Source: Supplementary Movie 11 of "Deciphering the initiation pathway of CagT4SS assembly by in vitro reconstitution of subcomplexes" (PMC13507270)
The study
The authors purify three Helicobacter pylori proteins of the Cag type IV secretion system (CagX, CagY and CagM; genes from strain G27, expressed in E. coli), mix them in vitro, and study how they associate using electron microscopy, mass spectrometry and high-speed atomic force microscopy (HS-AFM).

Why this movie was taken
To watch purified molecules in real time when CagM is added to CagX-CagY complexes. There are no cells and no fluorescent markers. CagX and the PRC-OMCC part of CagY were pre-mixed 1:1 and immobilized on bare mica; 571 nM CagM was then added. The opening label calls the starting particles CagXY rings. Single panel, wide field, continuous scanning at 1 s per frame. Colour shows height, from black (0 nm) to white (24 nm). The printed clock reads 0.00 s in the first frame and 53.00 s in the last usable frame; the exact moment of CagM addition is not given. Scale bar 50 nm. The paper text does not identify the tall, bright elongated objects.

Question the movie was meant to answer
Does the appearance of the rings or their surroundings change after CagM is added, and if so where, when and how?

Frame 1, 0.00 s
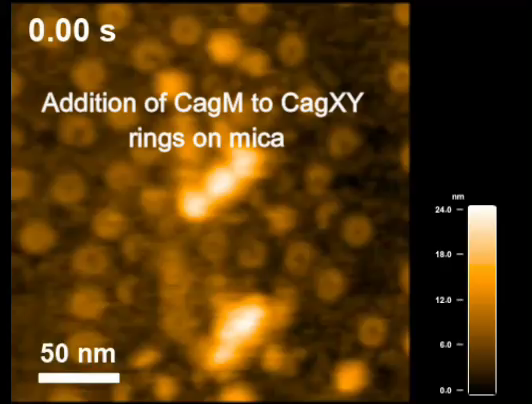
The Cag type IV secretion system is the machine *H. pylori* uses to deliver CagA into gastric epithelial cells. In the bacterium, CagX and the C-terminal part of CagY (relatives of VirB9 and VirB10) help build the core that spans the periplasm and outer membrane, and on their own they form its periplasmic ring (PMC11024343), about 18.5 nm wide (PMC6620104). CagM, which has no counterpart in minimal type IV systems, belongs to the outer part of that core, with CagT and Cag3. Here membrane and partners are absent, so the experiment asks what CagM alone does to preformed CagX-CagY assemblies: bind them, remodel them, link them or fill the space between them.

At this point CagX and CagY are already assembled into many separate particles roughly 20 nm across, matching the periplasmic ring. They rise only about 4–5 nm above the surface around them, because the height scale starts at the lowest point. Several have a central dip, as expected of a ring lying flat; others look like filled discs or incomplete arcs, perhaps from tilt, partial assembly or a probe too blunt to resolve the pore. A few stand taller. Two elongated, lobed objects, about 50–60 nm long and over 20 nm high, are unidentified; stacked rings or aggregates are possible. The mica between particles is mottled, less bare on the left than on the right, with no continuous protein layer. Because the moment of addition is unknown, this is a starting reference rather than a proven CagM-free state.

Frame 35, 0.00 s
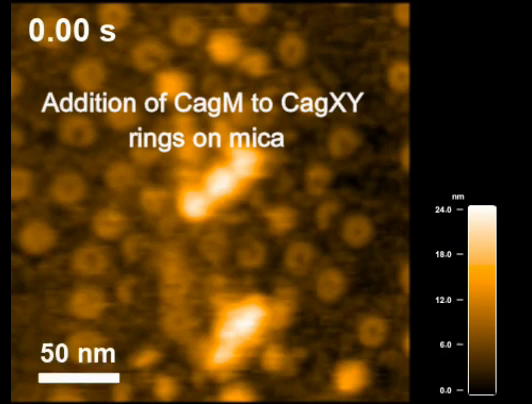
The CagX-CagY particles have had no time to respond: the clock still reads 0.00 s and every ring, arc and tall object keeps its place and height, so this is the same scan held under the title. This stillness therefore says nothing about how stable the rings are or how quickly CagM binds.

The held scan does come through slightly crisper, for reasons of video compression, and central dips are easier to see in several of the isolated particles. That modestly strengthens the reading that many CagX-CagY assemblies lie flat as rings, while the broken arcs remain compatible with partial assembly or tilt. The mica between them still carries only low, uneven material. Whether any of it is CagM already adsorbed, loose CagX or CagY, or simply background cannot be told from one scan; a real response would have to appear once the clock advances.

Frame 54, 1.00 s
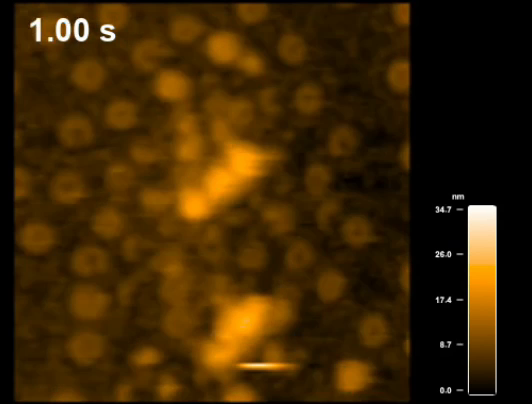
The CagX-CagY assemblies have not visibly responded to CagM in this first second of scanning. Rings, arcs and both tall objects keep their places, so the complexes hold firmly to the mica. They look fainter only because the height scale now tops out at 34.7 nm instead of 24; read against it, the rings still rise about 4–5 nm above their surroundings and the tall objects still reach just over 20 nm, so nothing has flattened or disassembled. The weaker central dips likewise need not mean filled pores.

The mica between particles has gained no clear layer. This is compatible with CagM being present: at typical protein association rates (10⁵–10⁶ M⁻¹ s⁻¹), 571 nM would leave each free site waiting about 2–20 s, and a few bound or mobile molecules could escape detection. The short, very tall streak beside the lower elongated object spans only a few scan lines, so it is probably a probe disturbance or a loose molecule briefly caught, not a new assembly.

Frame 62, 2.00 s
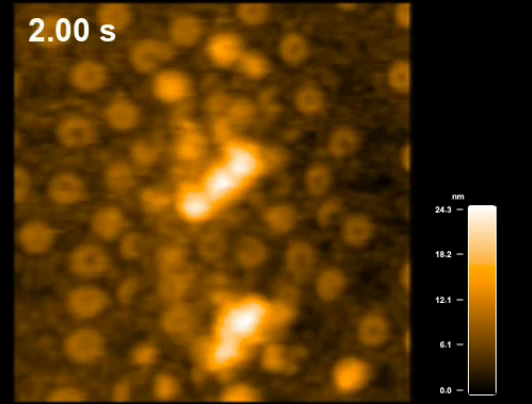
The CagX-CagY assemblies still show no clear response to CagM. Rings and incomplete arcs hold their places, their 20 nm width and their rise of about 4–5 nm above the surface, and central dips are again readable in many of them, so the faint pores at 1 s had not been filled; the height range has simply returned to about 24 nm. The mica between them remains low and mottled. CagM may be arriving as single molecules too mobile or too low to resolve, but no layer or bridge has formed.

The very tall streak beside the lower elongated object is gone, which supports a brief probe disturbance or passing molecule. Small lobes remain there, but one was already present, so they are not good evidence of new binding.

The upper elongated object resolves into three lobes spaced at roughly one ring diameter. It could be a cluster of ring-sized units, perhaps tilted or upright, though its composition is unknown. Since it predates this interval, its sharper outline is not growth.

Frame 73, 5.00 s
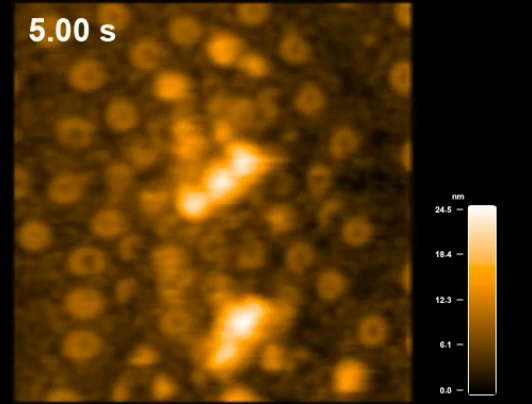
The CagX-CagY rings still show no lasting response to CagM after three more scans. Isolated rings keep their places, their roughly 20 nm width and their height, and central dips remain readable in many of them. CagM is a protein of roughly 40 kDa, probably 4–5 nm across if compact, so a full collar of it should noticeably widen a ring. None has widened, but one or two bound copies could escape detection. The faster end of the binding times I estimated has now passed, although slow delivery, a low-affinity site or binding before the clock started could each explain the lack of change.

The less ordered material beside the upper elongated object, and the patch between the two tall objects, are less steady. Their outlines shift and turn streaky from scan to scan without net growth, which suggests loosely held protein jostled by the probe or by thermal motion. It was there at the start, so it cannot be assigned to CagM. The mica has gained no continuous layer.

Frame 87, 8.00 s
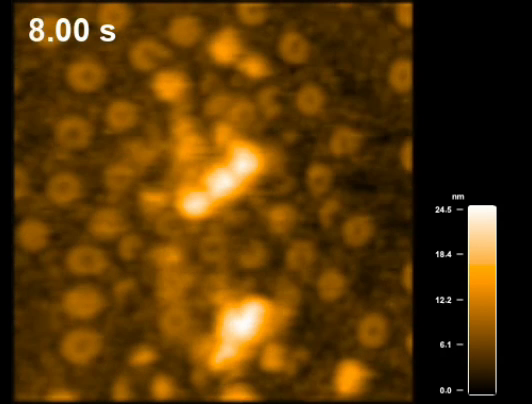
The CagX-CagY rings still show no lasting response to CagM at 8 s. They keep their places and footprints, and no new ring, collar or bridge has formed. What varies is how complete individual rings look: one near the upper left now reads as a rim open on one side, while another at the left shows its central dip more clearly than at 5 s. Changes in both directions, no larger than those between neighbouring scans, fit probe contact or slight rocking of a flexible rim better than subunits being gained or lost.

Brief streaks only a few scan lines long cross the mica near the upper tall object at 7 and 8 s. They could be loose molecules, possibly CagM, skidding under the probe, but feedback noise would look the same. None leaves a deposit, and the disordered patches still fluctuate without growing. If CagM is arriving, it is not yet accumulating visibly between the rings.

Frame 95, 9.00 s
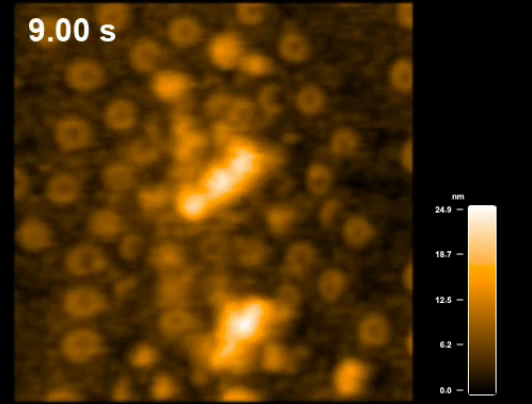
The CagX-CagY rings still show no lasting response to CagM, but one of them tests the earlier idea about open rims. The ring near the upper left that was open on one side at 8 s now reads as a closed rim around a central dip, in the same place and with no visible fragment arriving. Reversal within one scan fits a rim segment that flexes or is pushed by the probe better than subunits being lost and replaced, though rapid rebinding is not excluded. Meanwhile another ring at the left looks notched, so such changes still run in both directions.

One isolated ring on the right now carries a small point on its outer edge. A single CagM could be about that size, but so could a distorted rim; only persistence over further scans would favour binding. The mica remains low between rings, and the slightly dimmer tall objects have not clearly lost material.

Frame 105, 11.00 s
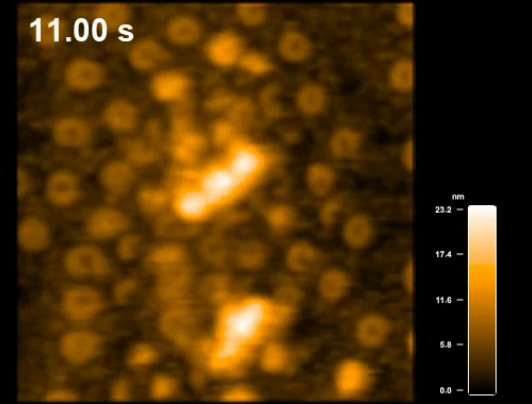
The CagX-CagY rings still show no lasting response to CagM at 11 s. Nearly all keep their positions and roughly 20 nm footprints, and the left-hand ring that looked notched at 9 s again shows a rim around a clear central dip, so that notch was not a stable loss of subunits. The point on the right-hand ring is not distinct enough to count as bound CagM.

One particle left of centre now looks stretched to one side by a few nanometres. A CagM molecule beside it could do this, but so could a rim dragged along the scan direction, and this is only one scan. Between the tall objects, a ring-like outline has blurred into a broader, low patch, consistent with loosely held protein shifting rather than accumulating. The upper tall object's three lobes are clearer but no taller, since the height range has dropped to 23.2 nm. The mica remains low, so if CagM is binding, its occupancy is still below what this wide scan resolves.

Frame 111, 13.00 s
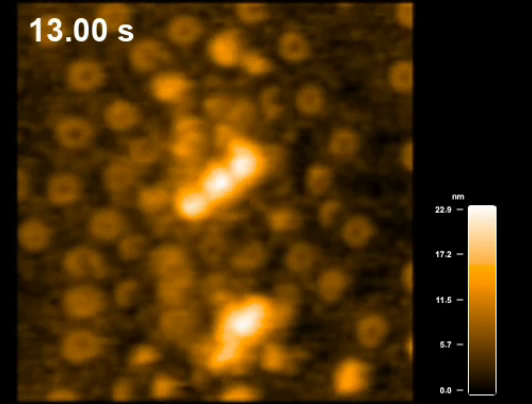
The CagX-CagY rings still show no lasting response to CagM at 13 s. The particle left of centre that looked stretched at 11 s is round again at its original site, with a faint central dip, so the extension was a passing distortion or a very brief contact, not stably bound CagM. Its neighbours keep their footprints, and the mica between them stays low.

The one change lasting two scans is at the upper tall object, where the end lobe now has a shoulder reaching toward a small mass beside it. That mass was already there at 11 s, so loosely held protein probably shifted or leaned against the lobe; CagM joining the two is possible, but nothing identifies it. The disordered columns beside and below this object still rearrange into patches and arcs without spreading, so weakly attached protein remains more mobile than the rings.

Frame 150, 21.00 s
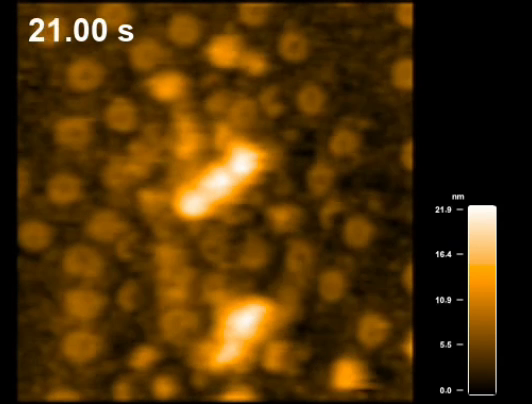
The CagX-CagY rings still show no lasting response to CagM at 21 s. Isolated rings keep their places and roughly 20 nm footprints, with no collar or bridge and no layer on the mica. My rough 2–20 s binding window has now largely passed. If CagM was present from the start, either it binds more slowly or weakly than assumed, it was already bound, or a few copies per ring escape this wide scan.

The changes are in the crowded centre. Between the tall objects, blurred protein now resolves into two adjoining ring-like outlines. Because these outlines have faded and returned before, loosely held rings settling under the probe explain them better than new assembly. Left of the upper tall object, a faint ring blurs into patchy material, while a nearby column narrows, so protein is being rearranged without clear net gain.

The shoulder on the upper tall object has lasted through this interval, so it is a stable contact rather than a momentary lean, but it has not grown and its composition remains unknown.

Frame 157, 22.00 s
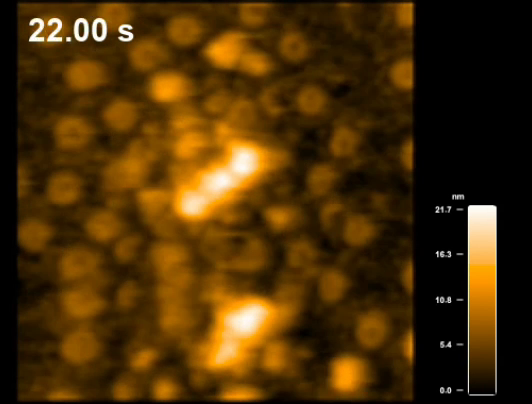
The CagX-CagY rings still show no lasting response to CagM, and this scan shows that the crowded centre had not settled. Between the tall objects, the two adjoining rings seen at 21 s smear into one flattened outline crossed by streaks along the scan lines. Loosely held rings moving or being dragged while the probe passes would produce this; true fusion would have to persist.

Beside the upper tall object, the column that had narrowed is again a broader, rounded mass with fainter material above it, and the patch to its left draws into a more compact disc. Both changes happen within one scan without clear net gain, so existing protein shifting fits better than CagM arriving, although a few added copies cannot be excluded. The shoulder on the tall object persists.

Among the isolated rings, one at the upper left loses its dip while another just below it shows its rim more clearly, so pores are not filling as a group. The mica stays low.

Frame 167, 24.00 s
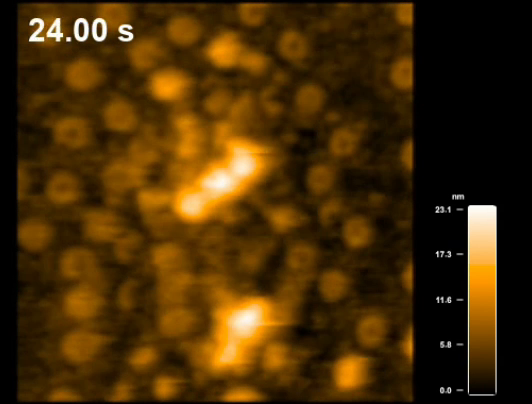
The CagX-CagY rings still show no lasting response to CagM at 24 s. Isolated rings keep their places and footprints, and a few on the right and left show clearer central dips, so their pores are not being plugged.

Between the tall objects, the flattened outline seen at 22 s has broken up into low, patchy material within a scan or two. This argues against fusion of the two rings and fits weakly held protein that moves faster than the probe can trace it; real loss from the surface is possible if no outline returns. Beside the upper tall object, the rounded mass narrows back into a column, while the disc-like patch to its left spreads out again. These are reversals, not accumulation.

The upper tall object's shoulder persists, but its end lobe is now lower than the middle one. A scan-line streak crosses that end, so probe disturbance is likelier than loss of a subunit. The mica gains no layer.

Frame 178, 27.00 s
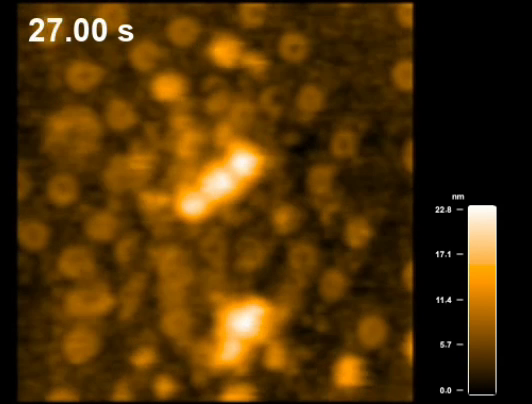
One CagX-CagY ring now shows the first strong candidate response to CagM. Near the upper left, an isolated ring that kept its 20 nm width through 25 s broadens abruptly at 26 s to a little over 30 nm and is still that wide at 27 s. Its faint dip remains visible inside at 26 s, while the new material lies thicker along one side, so protein has probably gathered unevenly around an intact ring. Height does not fall to match, so added protein explains this better than flattening. CagM joining the periphery is plausible: the complete outer-membrane core, which contains CagM, is about 41 nm wide (PMC6620104), and in a companion movie of one CagX-CagY ring with CagM the outer ring is often incomplete. Gaining so much within about one scan suggests cooperative binding or an oligomer landing, but a loose CagX-CagY aggregate could look similar.

A second particle, at the lower left, also widens at 26–27 s, mostly sideways and with streaks, so dragging by the probe is possible. Most rings stay unchanged, so any response is local. Ring-like outlines reappear between the tall objects, arguing against complete loss there at 24 s.

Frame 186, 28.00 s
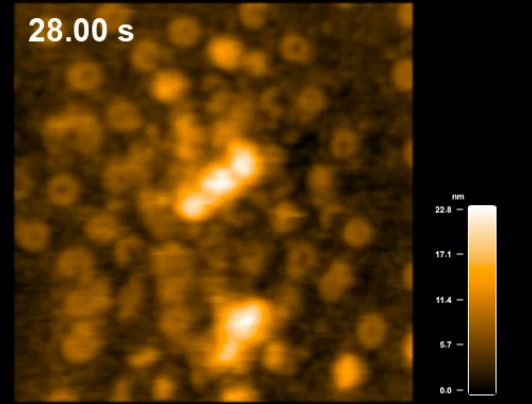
The enlarged CagX-CagY particle at the upper left keeps its extra material for a third scan, so this is more than a passing probe disturbance. It is still about 30 nm wide, with a faint dip inside a ring-like rim toward one side and a raised band capping the other. The original ring therefore probably survives, with protein gathered against part of its periphery rather than spread evenly around it. An incomplete outer ring of CagM would look like this. The band's streaks suggest some of the protein is still loosely held, and a loose CagX-CagY fragment would look similar.

The widened lower-left particle now spreads along both axes rather than mainly sideways, which weakens pure probe dragging as its cause. A right-hand particle gains a one-sided bulge, seen in this scan only. Isolated neighbours stay about 20 nm wide, some with clearer pores, so any response remains confined to a few sites.

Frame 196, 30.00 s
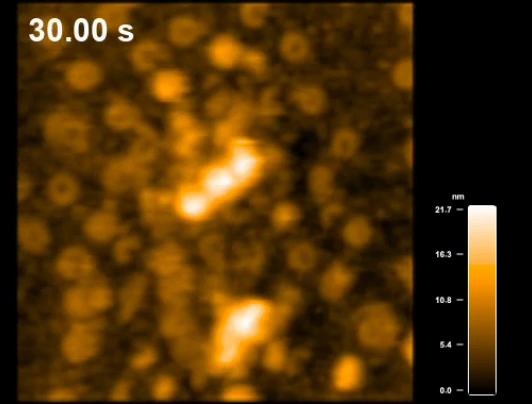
A second isolated CagX-CagY ring now makes the transition, strengthening the case for a response to CagM. Near the lower right, a ring still about 20 nm wide at 28 s is nearly 30 nm wide at 29 s, with extra material capping one side. By 30 s the outline is rounder, about 25 nm wide, and encloses a faint, roughly central dip. Its height hardly changes, so spreading of the same protein would not explain the gain. Quiet mica around it, with no fragment seen approaching, makes a stray CagX-CagY aggregate less likely here.

A long wait and then a broad collar within a scan or two suggests that the first step is rare and later copies join quickly, probably cooperatively; a preformed CagM oligomer docking would look similar. The upper-left particle goes the other way: its streaky band is gone by 30 s and its width falls to about 25 nm, with roughly half the added material lost. Its collar was therefore only partly secured, and bound protein can leave as well as arrive, though the probe may have helped remove it. Most other rings stay narrow, so conversion is ring by ring.

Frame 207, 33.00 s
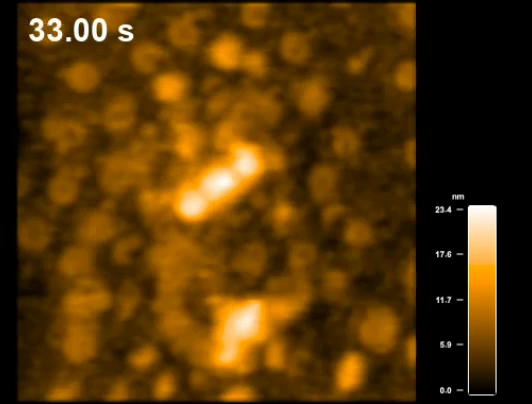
The lower-right CagX-CagY conversion is holding, though less completely than at first: the particle has stayed about 25 nm wide, against about 20 nm for its neighbours, for five scans. At 31–32 s it is lopsided, with extra height on one side of a surviving dip, and the dip then weakens. A partly filled collar of stably bound protein, plausibly CagM, fits this. The upper-left particle has now lost most of its gain: by 32–33 s it is down to about 22 nm, its original ring and dip show again, and only patchy material remains on one side. Since the ring survives, peripheral protein seems to have come off an intact CagX-CagY core.

A small mass, new at 31 s, appears near the upper right on previously low mica and remains through 33 s. Protein is therefore still landing from solution; CagM is possible, but a stray fragment would look the same. Above the upper tall object, patchy material forms a broad, ring-like outline at 33 s, which needs another scan. The streaky arm beside the lower tall object is probably loose protein dragged by the probe.

Dips fade in many unwidened rings together, suggesting poorer probe resolution rather than pores filling.

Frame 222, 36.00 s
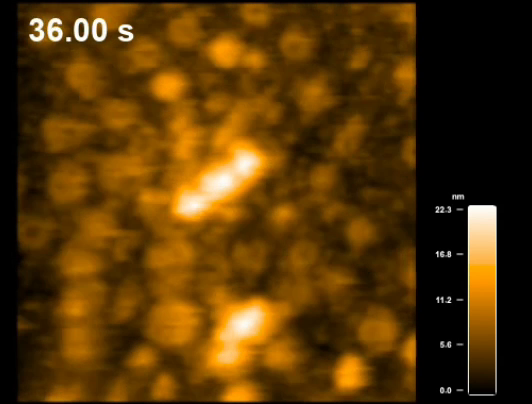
A third site now yields a wide assembly. Beside the lower tall object, a column of diffuse protein had a small ring-like outline at its foot in several earlier scans, and by 36 s that foot becomes a compact disc at least 30 nm across. Its whole footprint rises by about 2 nm in one scan while the column above it loses nothing, so protein has been added here rather than only settling into order. A CagX-CagY ring gaining peripheral CagM is plausible, but scan-line streaks cross the disc and one scan cannot show stability.

An isolated ring at the left also looks broader and streaked at 36 s, about 24 nm against 20, which is too small and too recent to count. The lower-right collar still holds at about 25 nm.

The broad outline above the upper tall object was still faintly visible at 35 s but breaks up by 36 s, so it was not a stable ring. The upper-left particle now looks triangular and little wider than a bare ring; protein left along part of its rim would give that shape. The lower tall object's arm vanished by 34 s, as expected of loose or dragged protein.

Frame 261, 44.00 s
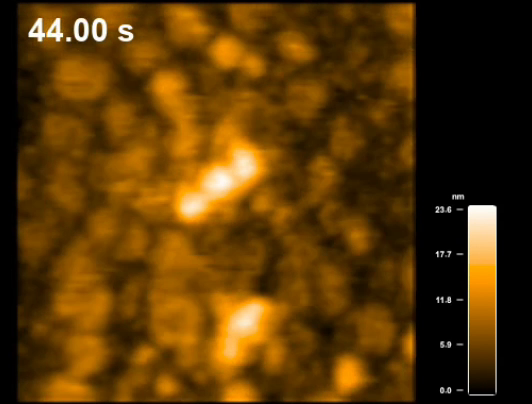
Another CagX-CagY ring converts in this interval. The ring near the upper-left corner, above the triangular particle, broadens between 36 and 37 s from little over 20 nm to well over 30 nm and stays wide through 41 s. It gets no lower, so added protein, plausibly CagM, fits better than flattening, and its abruptness again suggests cooperative joining or a docking oligomer. At 42–43 s it is narrower and irregular, then broad again at 44 s, so the collar is not fixed: protein may leave and return, or the probe may push it.

The lower-right collar shows the same instability. It shrinks to about 20 nm with a ragged outline at 39–40 s and is back near 25 nm by 42–44 s. Near the upper right, a ring carries a wide, streaked outline at 40 s only. A ring cut by the upper edge also broadens at 42 s and partly narrows afterwards. Exchange of peripheral protein on a surviving ring would explain all of these; in a companion movie of one ring with CagM, parts of the outer ring likewise come and go.

The disc beside the lower tall object is steadier, and by 44 s a rim surrounds a shallow dip, which favours an ordered wide ring. From 40 s, protein bridges a tall compact particle to the material above the upper tall object, either loose protein settling or new binding. The lower-left mass keeps rearranging, while several small rings remain unconverted.

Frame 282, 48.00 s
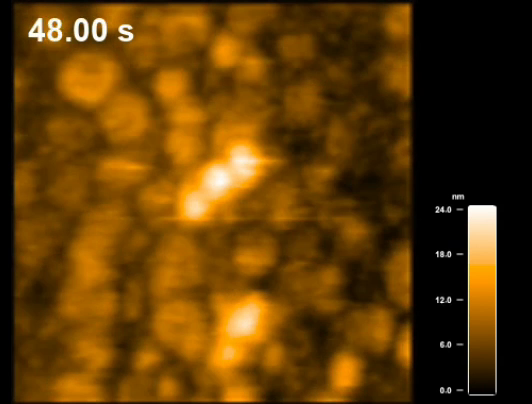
The clearest conversion yet happens here: the CagX-CagY ring just below and beside the wide upper-left-corner ring is still about 20 nm across through 45 s, then roughly 30 nm at 46 s. It gains height as well as width and stays wide through 48 s, when a rim and shallow dip show. Ordered peripheral addition, plausibly of CagM, explains this better than flattening or a fragment sticking to one side. The change within one scan again suggests cooperative joining or an oligomer docking.

A further ring, at the upper edge to the left of the pair of tall particles, converts over the same seconds. It becomes lopsided at 44 s, is nearly 30 nm wide at 46 s and more than 30 nm at 47–48 s, so here the collar takes several scans to fill. The neighbouring ring cut by the edge is also broad again from 46 s.

The corner ring stays broader than before its conversion but is cut back on one side at 46–47 s; at 48 s it is round, over 30 nm wide and several nanometres taller. Protein may be rejoining or adding on top; one scan cannot exclude lifting or probe force.

The disc beside the lower tall object persists. To the right of that object, small particles give way at 45 s to a broad, patchy outline, perhaps merging rather than conversion. A ring reappears between the tall objects at 48 s, where loosely held rings have come and gone before. The response remains ring by ring.

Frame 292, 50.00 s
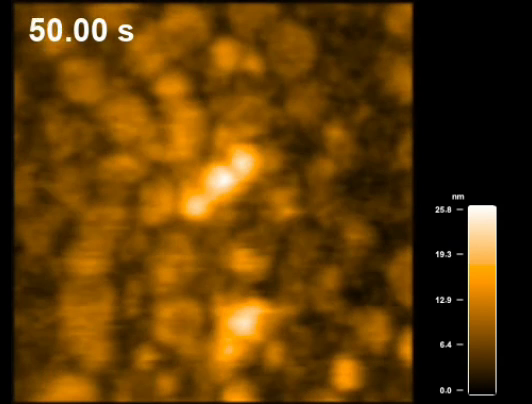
Another isolated CagX-CagY ring converts, to the upper right of the tall compact particle above the upper tall object. It is still about 20 nm across at 49 s but becomes a rounded disc of roughly 30 nm by 50 s, around nearly the same centre and without an obvious drop in height. That again favours protein added around the periphery, plausibly CagM, joining cooperatively or docking as an oligomer. The same ring carried a wide, streaked outline for a single scan at 40 s and then lost it, so an earlier attempt may have failed; this broader form has also been seen in only one scan and its stability is untested.

The upper-left-corner ring moves the other way: it breaks into a streaked patch at 49 s and is lower and narrower at 50 s. Its taller, rounder form at 48 s was therefore not lasting order. Either its collar is loosely held and partly lost, or the probe is disturbing it. Its neighbour is skewed at 49 s but remains broad, as does the ring at the upper edge, and the disc beside the lower tall object keeps its rim and dip. Wide assemblies thus differ in stability, while the ring between the tall objects breaks up once more.

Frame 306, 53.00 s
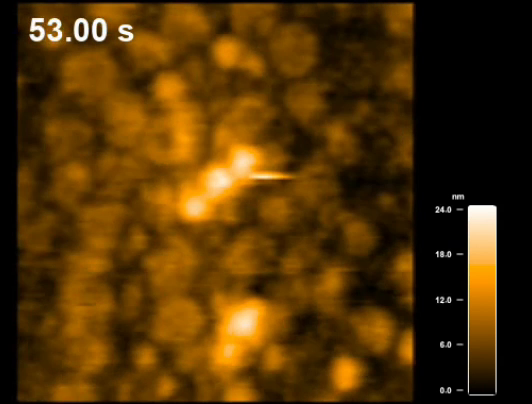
The CagX-CagY rings end the movie with their broad collars largely intact. The upper-right ring that converted at 50 s stays roughly 30 nm wide through 53 s, so that conversion is more than a one-scan distortion. The upper-left-corner ring is back above 30 nm at 51 s and stays near that width, so its collar recovered, whether the probe had only disturbed it or protein left and rebound. The upper-edge ring and the disc beside the lower tall object also persist, though the disc's dip fades by 53 s.

Beside the column at the upper tall object, a curved rim around a dip appears at 51 s and remains. Loose protein there may have ordered into a wide ring, but the column obscures one side. A rounder outline also returns between the tall objects, an unreliable site.

Several particles stay near 20 nm. No continuous layer covers the mica, but the left side has filled in: the typical surface there lies about 1.5 nm higher than at 25 s, roughly twice the rise on the right. Overall, rings widen individually after 26 s, consistent with infrequent, abrupt CagM recruitment to their peripheries. The volume gained is roughly that of 20–30 CagM-sized proteins, an upper estimate because the probe broadens edges; the native outer core holds two CagM per CagX, or 28 (PMC7511236). Height alone cannot identify the added protein. In a companion movie, the CagM-DEK mutant leaves CagX-CagY rings without such collars for three minutes, which makes CagM much likelier than loose CagX-CagY here.

